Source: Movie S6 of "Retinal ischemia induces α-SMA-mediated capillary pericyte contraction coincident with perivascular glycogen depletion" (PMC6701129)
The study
The authors block the central retinal artery of mice, in some experiments re-open it, and examine retinal vessels and the contractile cells on their walls, in the living eye and in dissected retinas.

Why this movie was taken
It is one of a set of adaptive optics scanning light ophthalmoscopy (AOSLO) movies of large and small vessels before occlusion and after re-opening. This one is labelled "Recanalisation - Large arterioles" and shows the retina of an anaesthetised NG2-DsRed mouse after re-opening. For AOSLO with recanalisation, the artery was tied with a suture, later released. Red: DsRed in smooth muscle cells of the arteriole wall, a sum of 1000 registered frames, so a still image. Green: pseudo-coloured blood flow signal from moving red blood cells, imaged in near-infrared light. The channels are overlaid in a single panel. Capture rate 25 frames per second; playback speed and exact time after re-opening are not stated. Scale bar 10 µm.

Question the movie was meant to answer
What is the state of blood flow in large retinal arterioles after the artery is re-opened?

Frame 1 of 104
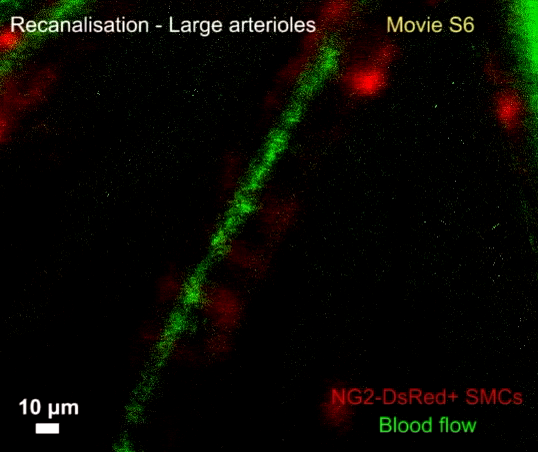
Retinal arterioles carry blood from the central retinal artery out across the inner retina, and smooth muscle cells wrapped around their endothelial tube set the lumen diameter. Because resistance rises roughly with the inverse fourth power of diameter, modest contraction cuts flow steeply. In kidney, capillaries stay constricted at pericytes after blood returns while arterioles do not narrow (PMC8947765), so untying the artery does not guarantee that every downstream vessel refills. The experiment asks whether the large arterioles are perfused after release.

Red cells appear to be moving through the central arteriole now: the motion-based flow signal runs along nearly its whole visible length, without a clear break. The perfused column is about 6 µm wide at half its peak signal and roughly 10 µm overall, whereas DsRed-positive smooth muscle cells flank it in patches roughly 20 µm or more apart. A cell-free plasma layer alone is too thin to explain that gap: about 2 µm in a healthy mouse arteriole (PMC6516827). A thick wall around a small lumen, or flow at the lumen edge too weak to register, remain possible. The authors' pre-occlusion arteriole movie shows a column about as narrow (5–6 µm at half height), so narrowness alone does not point to ischaemic constriction. Two neighbouring vessels also carry signal, the one beside the isolated smooth muscle cell much more strongly. One frame gives neither speed nor direction, and the summed DsRed image cannot show contraction as it happens.

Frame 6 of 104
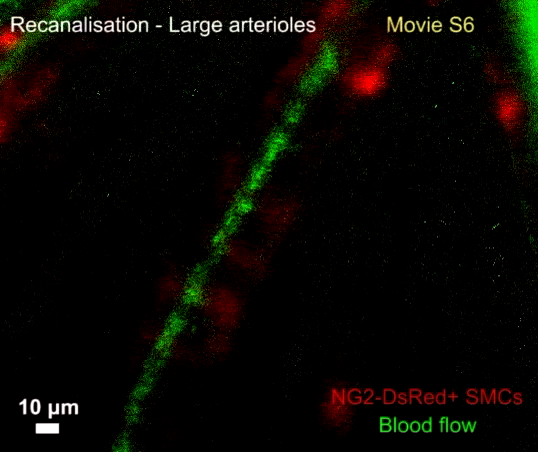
Red cells keep passing through the central arteriole, so its perfusion is sustained over this short stretch. The flow signal stays unbroken and confined to the same thin thread between the DsRed-positive smooth muscle cells, so the narrow column is not a chance sample from one frame. Persistence alone still cannot separate a constricted lumen from weakly detected flow at its edge. A few faint specks recur beside the thread near the lower smooth muscle cells, perhaps from slower cells at the lumen margin or in a small side branch.

The brightest spots barely move along the vessel, so they probably mark fixed differences in lumen or focus rather than travelling cells. In healthy mouse arterioles, blood moves at millimetres per second and could cross much of this field between frames, hiding its direction. The thread fades and refills locally, but these fluctuations are too brief to show vasomotion; uneven red cell spacing or the pulse could produce them.

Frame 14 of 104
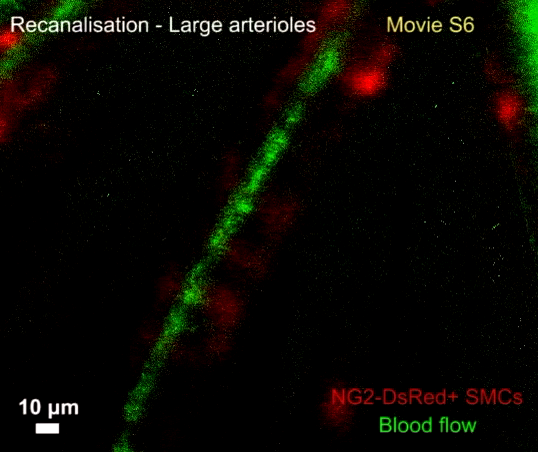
The central arteriole stays perfused, with no progressive widening or shutdown. Red cells still register along nearly its whole visible length, and the column swells and thins slightly between neighbouring frames. That flicker is probably uneven red cell spacing or the pulse, since smooth muscle usually relaxes over seconds.

The lumen's uneven profile is more informative. The flow column thins at the same point in every frame, just before the bright spot between the lower DsRed-positive smooth muscle cells, and is broader near the strongly labelled cell at the upper end. A fixed waist argues against a passing gap between red cells. It could be a focal constriction held by nearby smooth muscle, but a vessel dipping out of focus would look similar, and the still DsRed image cannot show which cells are contracted. The waist does not stop flow: red cells are detected on both sides of it throughout.

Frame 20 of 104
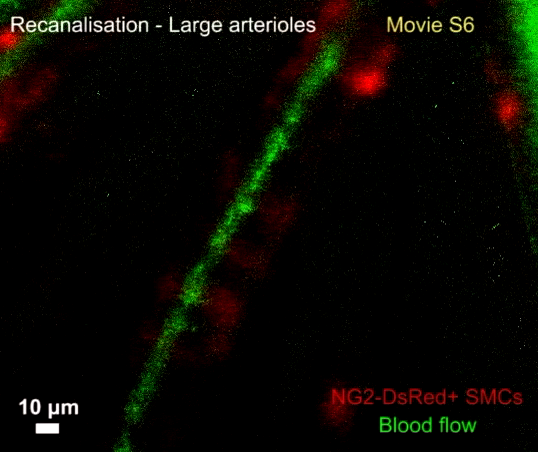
The central arteriole remains perfused, and the gaps in its red cell column come and go without any sign of flow stopping. Just downstream or upstream of the strongly DsRed-labelled smooth muscle cell (direction is unknown), the flow signal is pinched at first, fills in, thins again partway through the interval and is nearly continuous by its end. A plug of stuck cells or a tightening muscle cell would not be expected to reverse so quickly. Uneven red cell spacing, or pulsatile changes in speed that alter the motion contrast, fit better, though small focus shifts could contribute.

The lower waist also varies: it is sharp midway and less distinct now, so part of its narrowness follows the flicker in flow signal. The column's overall width has not clearly changed, so this interval shows neither relaxation nor further narrowing of the arteriole.

The vessel beside the isolated smooth muscle cell changes more at the end: flow signal along its edge roughly triples in one step and also appears over the muscle cell body. Signal over a cell outside the lumen suggests that the vessel's motion signal has spread, as a small focus shift would cause, rather than that the wall has dilated.

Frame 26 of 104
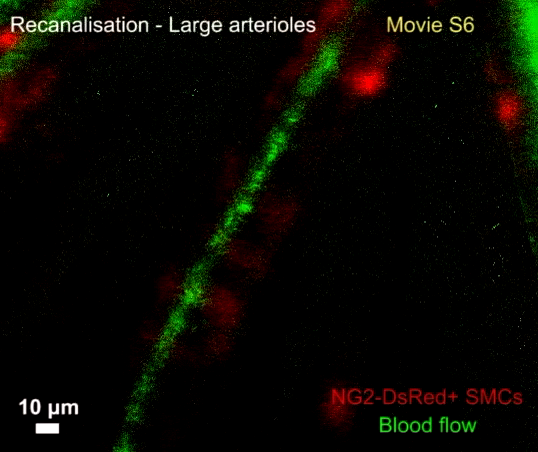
Red cells keep flowing through the central arteriole, and the two weak points already noted thin again without flow stopping. The waist beside the lower smooth muscle cells nearly loses its signal early in the interval and then partly refills. The pinch below the strongly DsRed-labelled cell is sparse again by the end.

The timing of this flicker still suggests uneven red cell spacing or the pulse, but such gaps should travel with the blood, whereas these return to the same places. My last note may therefore have discounted a fixed cause too far. A locally narrow or slightly out-of-focus lumen would probably give a weak signal that passing fluctuations could push below detection. That fits a focal constriction but does not prove one, since the DsRed image cannot show which muscle cells are contracted. The column between the two points looks a little slimmer now, a change no larger than earlier flicker, so active narrowing is not shown.

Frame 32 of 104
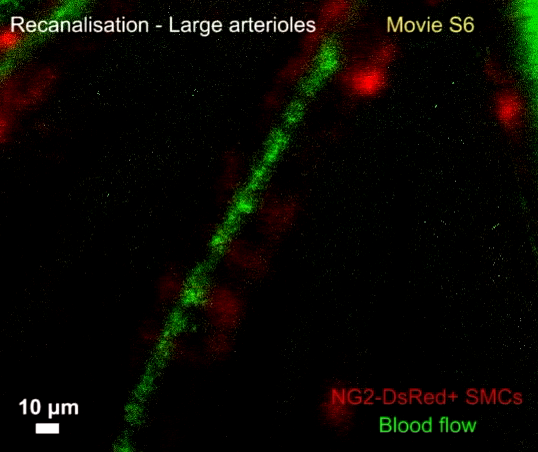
Red cells continue to perfuse the central arteriole, and the slimming I noted between its two weak points has not clearly progressed. The waist beside the lower DsRed-positive smooth muscle cells is sparse early in the interval, then refills; the pinch below the strongly labelled cell is also better filled by the end. Thinning that reverses within a few frames argues against smooth muscle tightening, although the recurrence at these two sites still allows a fixed narrow or slightly defocused segment.

The vessel beside the isolated smooth muscle cell changes more. Its edge signal holds through most of the interval, then drops by more than half in a single step at the end, while its core stays strong. The faint signal over the body of the muscle cell drops with it. Because that cell lies on the wall, outside the moving blood, a change covering both looks more like the vessel's motion signal sharpening with focus than red cells leaving the lumen margin. Its wall is unlikely to constrict that fast. The vessel on the opposite side varies only within its usual flicker.

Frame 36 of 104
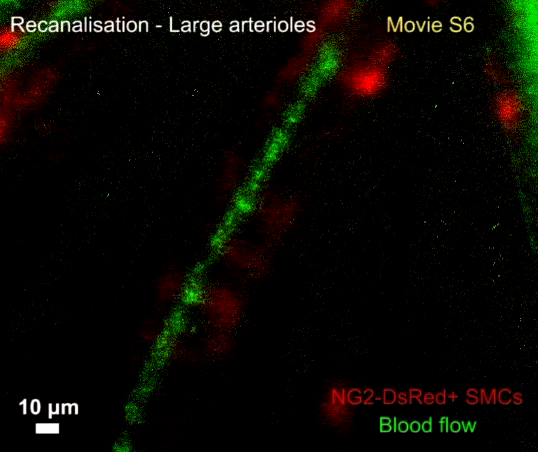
Flow signal returns to the margin of the vessel beside the isolated smooth muscle cell, filling in over two steps while its core never loses signal. The signal over the body of that muscle cell rises together with the edge, again including tissue where no blood runs. A focus shift that spreads the vessel's motion signal therefore explains the refilling better than extra red cells at the lumen edge or muscle relaxing, though some true change in marginal flow cannot be excluded. The opposite neighbour shows no change beyond its usual flicker, so a supply change shared by both vessels is not supported.

The central arteriole stays perfused but does not broaden. Its waist beside the lower DsRed-positive smooth muscle cells narrows to a thin bridge by the end, and the column farther along becomes patchy, while the stretch below the strongly labelled cell stays filled. The waist's repeated thinning keeps a fixed narrow or defocused segment plausible, but does not show active constriction.

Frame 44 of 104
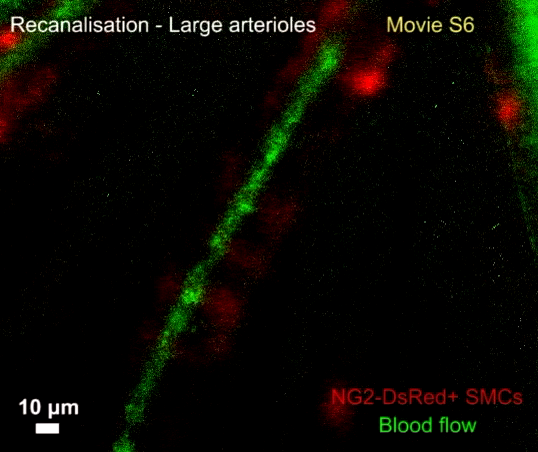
The central arteriole's red cell column fills in and becomes nearly continuous, most clearly at the end of the interval. The waist beside the lower DsRed-positive smooth muscle cells starts as a thin bridge, partly refills, thins again and is then better bridged, while the patchy stretch farther along also evens out. The column stays inside its earlier outline, so more of the same narrow lumen registers moving cells, with no evidence of the wall relaxing. Denser red cell supply, or a pulse-related speed change giving stronger motion contrast, could do this; steadier focus could add to it.

Even when well filled, the waist remains slimmer than the bright spot next to it. That keeps a fixed narrow or defocused segment plausible, and its quick reversals still argue against smooth muscle actively tightening or a lodged plug. The strongly perfused neighbour also ends well filled, but this single coincidence does not establish a common pulse in all the vessels.

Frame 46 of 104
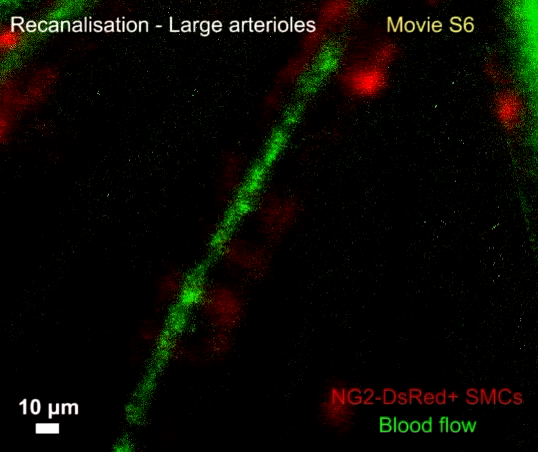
The central arteriole stays perfused, and its red cell column shifts where it is densest. It thins again at the familiar pinch below the strongly DsRed-labelled smooth muscle cell and in the short gap just beyond the bead there. Meanwhile the lower bright spot and the column past it register moving cells about a fifth more densely; the stretch between the middle muscle cells gains only slightly. Total signal along the vessel does not fall, which argues against a drop in supply and suggests that red cells are unevenly distributed along the lumen. No single cluster can be followed from one site to the other, so direction remains unknown.

The waist beside the lower smooth muscle cells is still slim but bridged, and the outline of the column is unchanged, so neither contraction nor relaxation is shown. The whole change appears in a single step because each image is held for two frames; frame counts therefore overstate how finely these fluctuations are sampled.

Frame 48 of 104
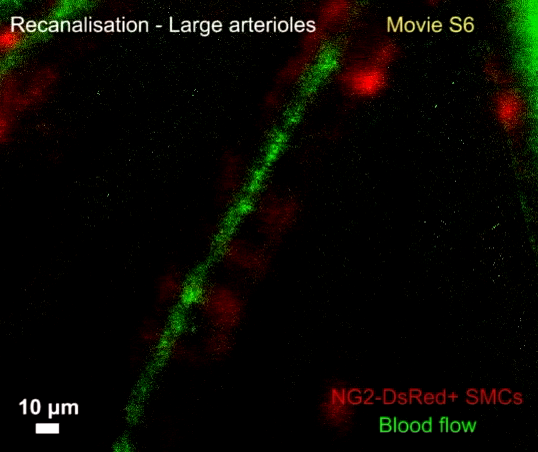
The central arteriole stays perfused, but its red cell column dims along most of its length in one step, by nearly a fifth overall. The stretches between the middle DsRed-positive smooth muscle cells, the waist, the lower bright spot and the column past it all register moving cells less densely; only the upper end and the pinch below the strongly labelled cell hold steady. A loss spread over so much of the vessel fits a brief change in red cell speed or number along it better than cells merely redistributed between segments. Faint motion in the surrounding tissue also drops, so a change in detection could contribute. The column's width barely changes, so contraction is not shown.

The waist beside the lower smooth muscle cells remains a slim bridge, and the bright spot next to it holds its place. Their stability while the signal around them varies still favours a fixed narrow or defocused segment. The faint specks beside the column are again at the same site, which keeps slow marginal cells or a small side branch possible, though no connecting branch is visible. Both neighbouring vessels remain perfused.

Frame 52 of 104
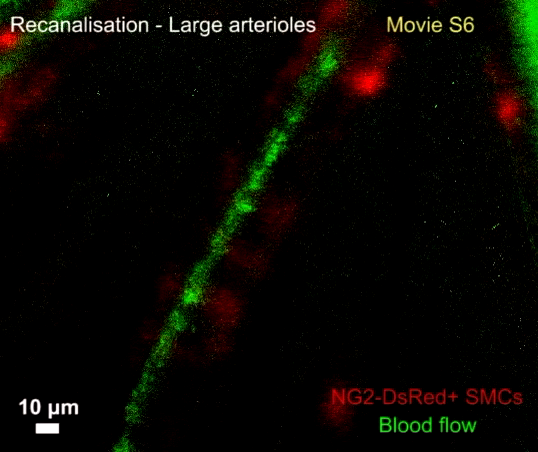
Red cells still perfuse the central arteriole, and the waist beside the lower DsRed-positive smooth muscle cells now fills over two steps to well above its usual signal. The column past the lower bright spot also recovers slightly from its dim state. By contrast, motion registers more sparsely beside and just below the strongly labelled cell. The bright beads between the middle muscle cells hold their places throughout, which again suggests fixed local features of lumen or focus rather than travelling clusters.

The waist can carry much more signal than it usually does, without the vessel around it widening. That weakens the case for a tight, held constriction there, although a mildly narrow or defocused segment remains possible.

In the vessel beside the isolated muscle cell, marginal flow signal withdraws by the end while the core stays strong, and the faint signal over the muscle cell's body withdraws with it. This repeats the earlier reversible fading and again fits a small focus shift better than wall contraction.

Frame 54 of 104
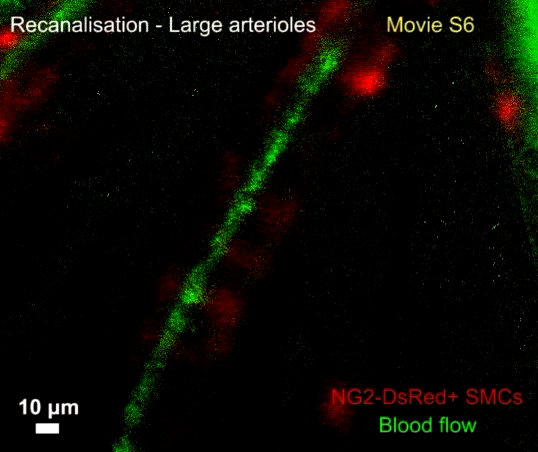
Flow signal returns to the margin of the vessel beside the isolated DsRed-positive smooth muscle cell, reversing the withdrawal I described last time. It rises about threefold along the edge in one step, extends past the muscle cell and also covers its body, while the core stays strong throughout. The muscle cell's DsRed image is still, so signal appearing over it probably means that the vessel's motion signal has spread with a focus shift; smooth muscle relaxing would not be expected to act this fast. Beyond the cell the refilling is uneven: a small signal-poor patch separates the dense core from a fainter strip along the edge, perhaps where marginal cells are sparse or slow.

The central arteriole stays perfused within the same narrow outline. Its column is slightly better filled beside the strongly labelled cell, while the waist loses the extra signal it had just gained; both changes lie within earlier flicker, and its bright beads hold their places. It does not broaden along with its neighbour, so this interval gives no evidence of its wall relaxing.

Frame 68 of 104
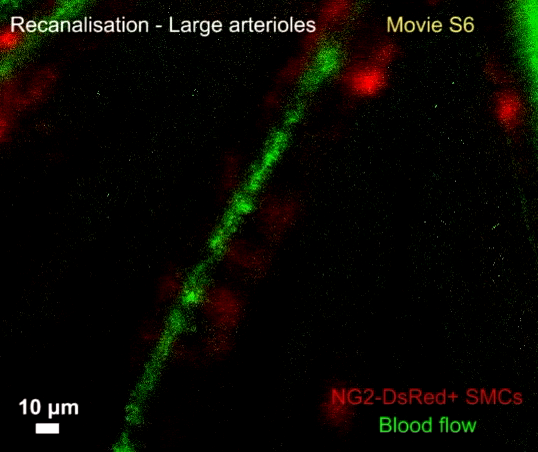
Red cells still perfuse all three vessels. The clearest change is again at the margin of the vessel beside the isolated DsRed-positive smooth muscle cell. Its edge signal varies but persists for most of the interval, then falls to about a third in one step at the end, leaving a strong core and a thin trace below that cell. The signal over the muscle cell's body disappears with it, so a focus shift fits better than wall contraction or marginal red cells vanishing. The high and low spells are unevenly long and playback speed is unknown, so they cannot be assigned to heartbeat or breathing, which can also move the eye.

The central arteriole does not fade with it. Its red cell column ends denser along most of its length, broadening slightly near the strongly labelled cell; the waist also gains signal, and only the pinch stays weak. The two vessels therefore do not follow one in-phase supply pulse, or they lie at different depths and respond differently to focus. The broadening is local and within earlier flicker, so smooth muscle relaxation is not shown.

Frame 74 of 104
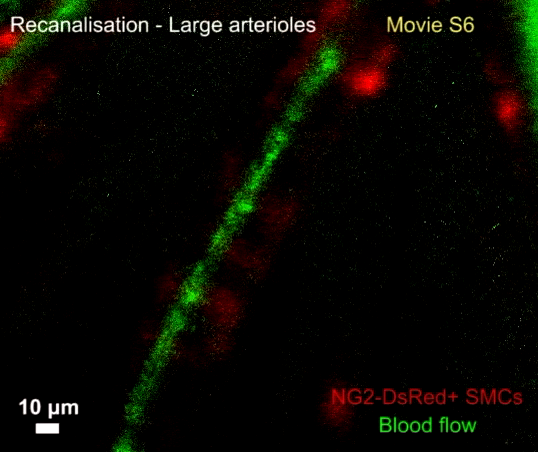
The central arteriole now carries a more continuous red cell column, with both weak points filling together and total signal at its highest so far. The pinch below the strongly DsRed-labelled smooth muscle cell fills over a few frames and stays bridged, although the stretch just beyond it slims slightly again by the end. The waist beside the lower muscle cells also broadens, leaving a fairly even column through to the far end. Since both sites can carry much more signal than usual, a tight, fixed constriction at either is less likely than I suggested; sparse or slow red cells there fit better. The column still lies within a narrow track, so general smooth muscle relaxation is not shown.

The vessel beside the isolated muscle cell loses the last thin trace along its edge, and its strong core now weakens slightly too, without losing flow. The two vessels again change in opposite directions, which argues against one in-phase pulse; a focus shift affecting vessels at different depths could produce this.

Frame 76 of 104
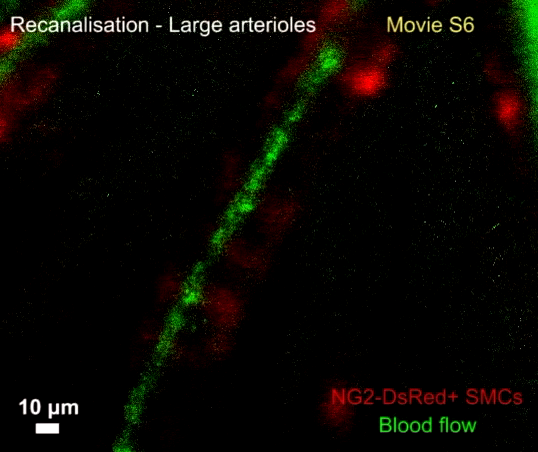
The central arteriole stays perfused, but its red cell column loses the continuity it had just gained. Moving cells register more sparsely at both familiar weak points, the pinch below the strongly DsRed-labelled smooth muscle cell and the waist beside the lower muscle cells. The far end slims as well, while the bright beads between them hold their places.

The two sites filled together and now thin together, which suggests one influence along the vessel, such as a brief change in red cell number or speed, with these segments nearest the detection limit. A focus shift could do the same. Smooth muscle tightening at several sites is unlikely, because the thinning appears in one step after an apparently repeated frame. The return to the same places means that my last note leaned too far from a fixed cause: a mildly narrow or slightly defocused segment remains possible, though a tight constriction does not follow. Both neighbouring vessels remain perfused with little change.

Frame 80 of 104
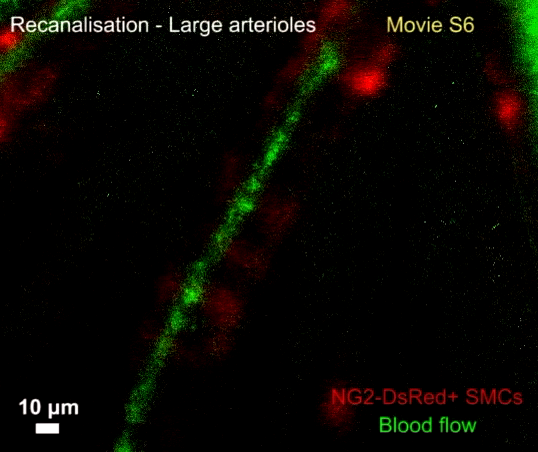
Red cells keep perfusing the central arteriole, and the sparse column I described last time recovers only in its lower part. The waist beside the lower DsRed-positive smooth muscle cells refills first and stays bridged, and the far end becomes more even. Next to the strongly labelled cell the column becomes sparser instead: the pinch thins further, its bead stays slim, and the stretch between the middle muscle cells thins as well. Total signal along the vessel is unchanged.

Loss in the upper column with gain in the lower fits uneven red cell spacing or speed better than a single change in supply along the vessel, so my last note's "one influence" reading is weaker. A small focus shift remains possible. The bright beads hold their places and the column keeps its narrow track, so neither wall relaxation nor tightening is shown.

The vessel beside the isolated muscle cell keeps its strong core, and a faint trace along its edge reappears, within its earlier flicker.

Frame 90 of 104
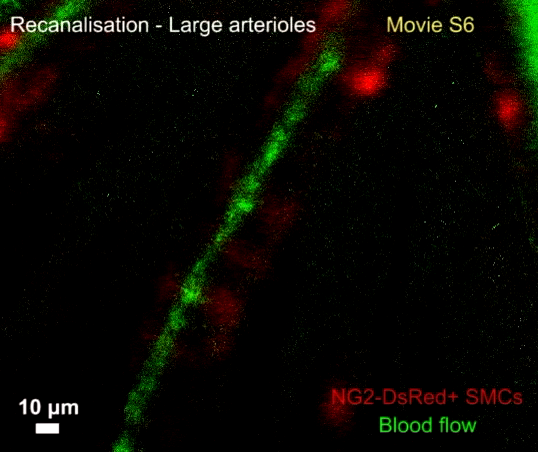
Red cells keep perfusing the central arteriole, and the segment just below the strongly DsRed-labelled smooth muscle cell now carries its fullest column of this interval. The pinch there partly fills, thins again and then fills to nearly the width of its neighbours, absorbing the bead that had stayed slim. A lumen held tightly shut by muscle could not do this, so sparse or slow red cells, or brief defocus, explain the pinch better. The column beside the strongly labelled cell is not denser, having peaked earlier in the interval.

The stretch between the middle muscle cells and the lower bright spot behaves differently, thinning, refilling and ending as a slim but unbroken bridge. Such local changes point to uneven red cell spacing or speed within an otherwise steady supply. The thinning has reversed once already, so it is not evidence of contraction, and the column's overall track has not widened.

The vessel beside the isolated muscle cell keeps its core, and its marginal signal stays low, with no clear recovery.

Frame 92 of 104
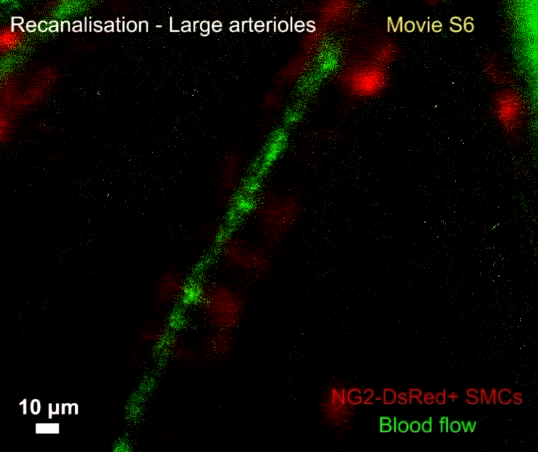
Red cells keep perfusing the central arteriole, but its column dims along most of its length. The full column just below the strongly DsRed-labelled smooth muscle cell is already lost: the pinch there thins again and its slim bead stands out once more, while the far end, past the lower bright spot, also becomes slimmer and sparser. The bridge between the middle muscle cells and the lower bright spot becomes fainter too, but stays unbroken. Only the part beside the strongly labelled cell holds or gains signal.

This all appears in one step, and matches earlier flicker in size, so smooth muscle contraction is unlikely. Passing variation in red cell speed or number, or slight defocus, still fits best. The bead's return to the same place suggests that a mild fixed feature of lumen or focus makes this segment prone to low signal, though it clearly does not block flow.

Both neighbouring vessels remain perfused with little change.

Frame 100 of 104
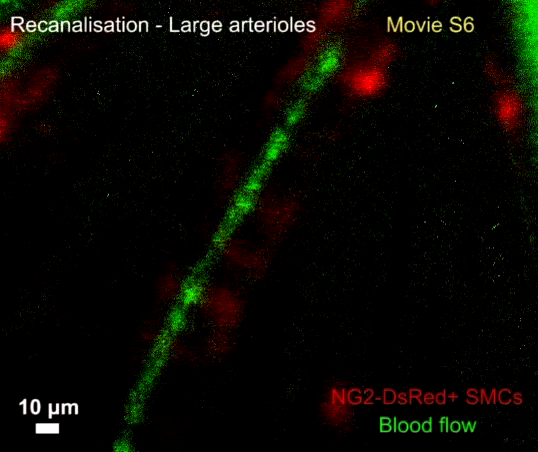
Red cells keep perfusing the central arteriole, and the segment past the lower bright spot recovers from the sparse state I described last time, ending as a fuller, nearly even column to the far end. The waist between the middle and lower DsRed-positive smooth muscle cells fills from the bright-spot side, thins again and is then better bridged. Its weakest point shifts a few micrometres along the vessel as it does so, which fits uneven red cell spacing or speed better than one muscle cell gripping a fixed spot, though small focus changes could add to this.

The bead below the strongly labelled cell is now denser, but sparse gaps remain on either side of it, so that segment still sits near the detection limit. The column keeps its narrow track, and both neighbours stay perfused. Flow through these arterioles is therefore sustained in this clip, with no lasting relaxation or tightening shown; whether the lumen is narrower than before occlusion remains unanswered here.

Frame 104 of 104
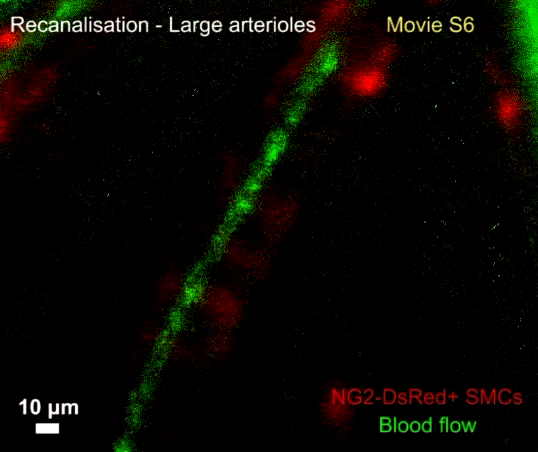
Red cells still perfuse the central arteriole at the end of the clip, though the recovery past the lower bright spot is already partly lost. There the column turns sparser and slimmer, and the stretch beside the middle DsRed-positive smooth muscle cells slims by the end. Meanwhile the segment beside the strongly labelled cell fills more evenly, with only a small gap above the bead below it. These opposing changes are no larger than earlier flicker and fit uneven red cell spacing or speed, or slight defocus, better than muscle contraction.

Both neighbours remain perfused. The movie therefore shows red cells flowing in these arterioles after re-opening, with no lasting stoppage in this clip. It does not show normal flow, because speed is unmeasured. The narrow column between widely spaced muscle cells is weak evidence for persistent constriction: the authors' pre-occlusion arteriole has a column about as narrow, with similar beading and flicker, although it is not known to be the same vessel. Nor does this clip test the capillaries downstream, which could stay blocked even while their feeding arterioles flow.

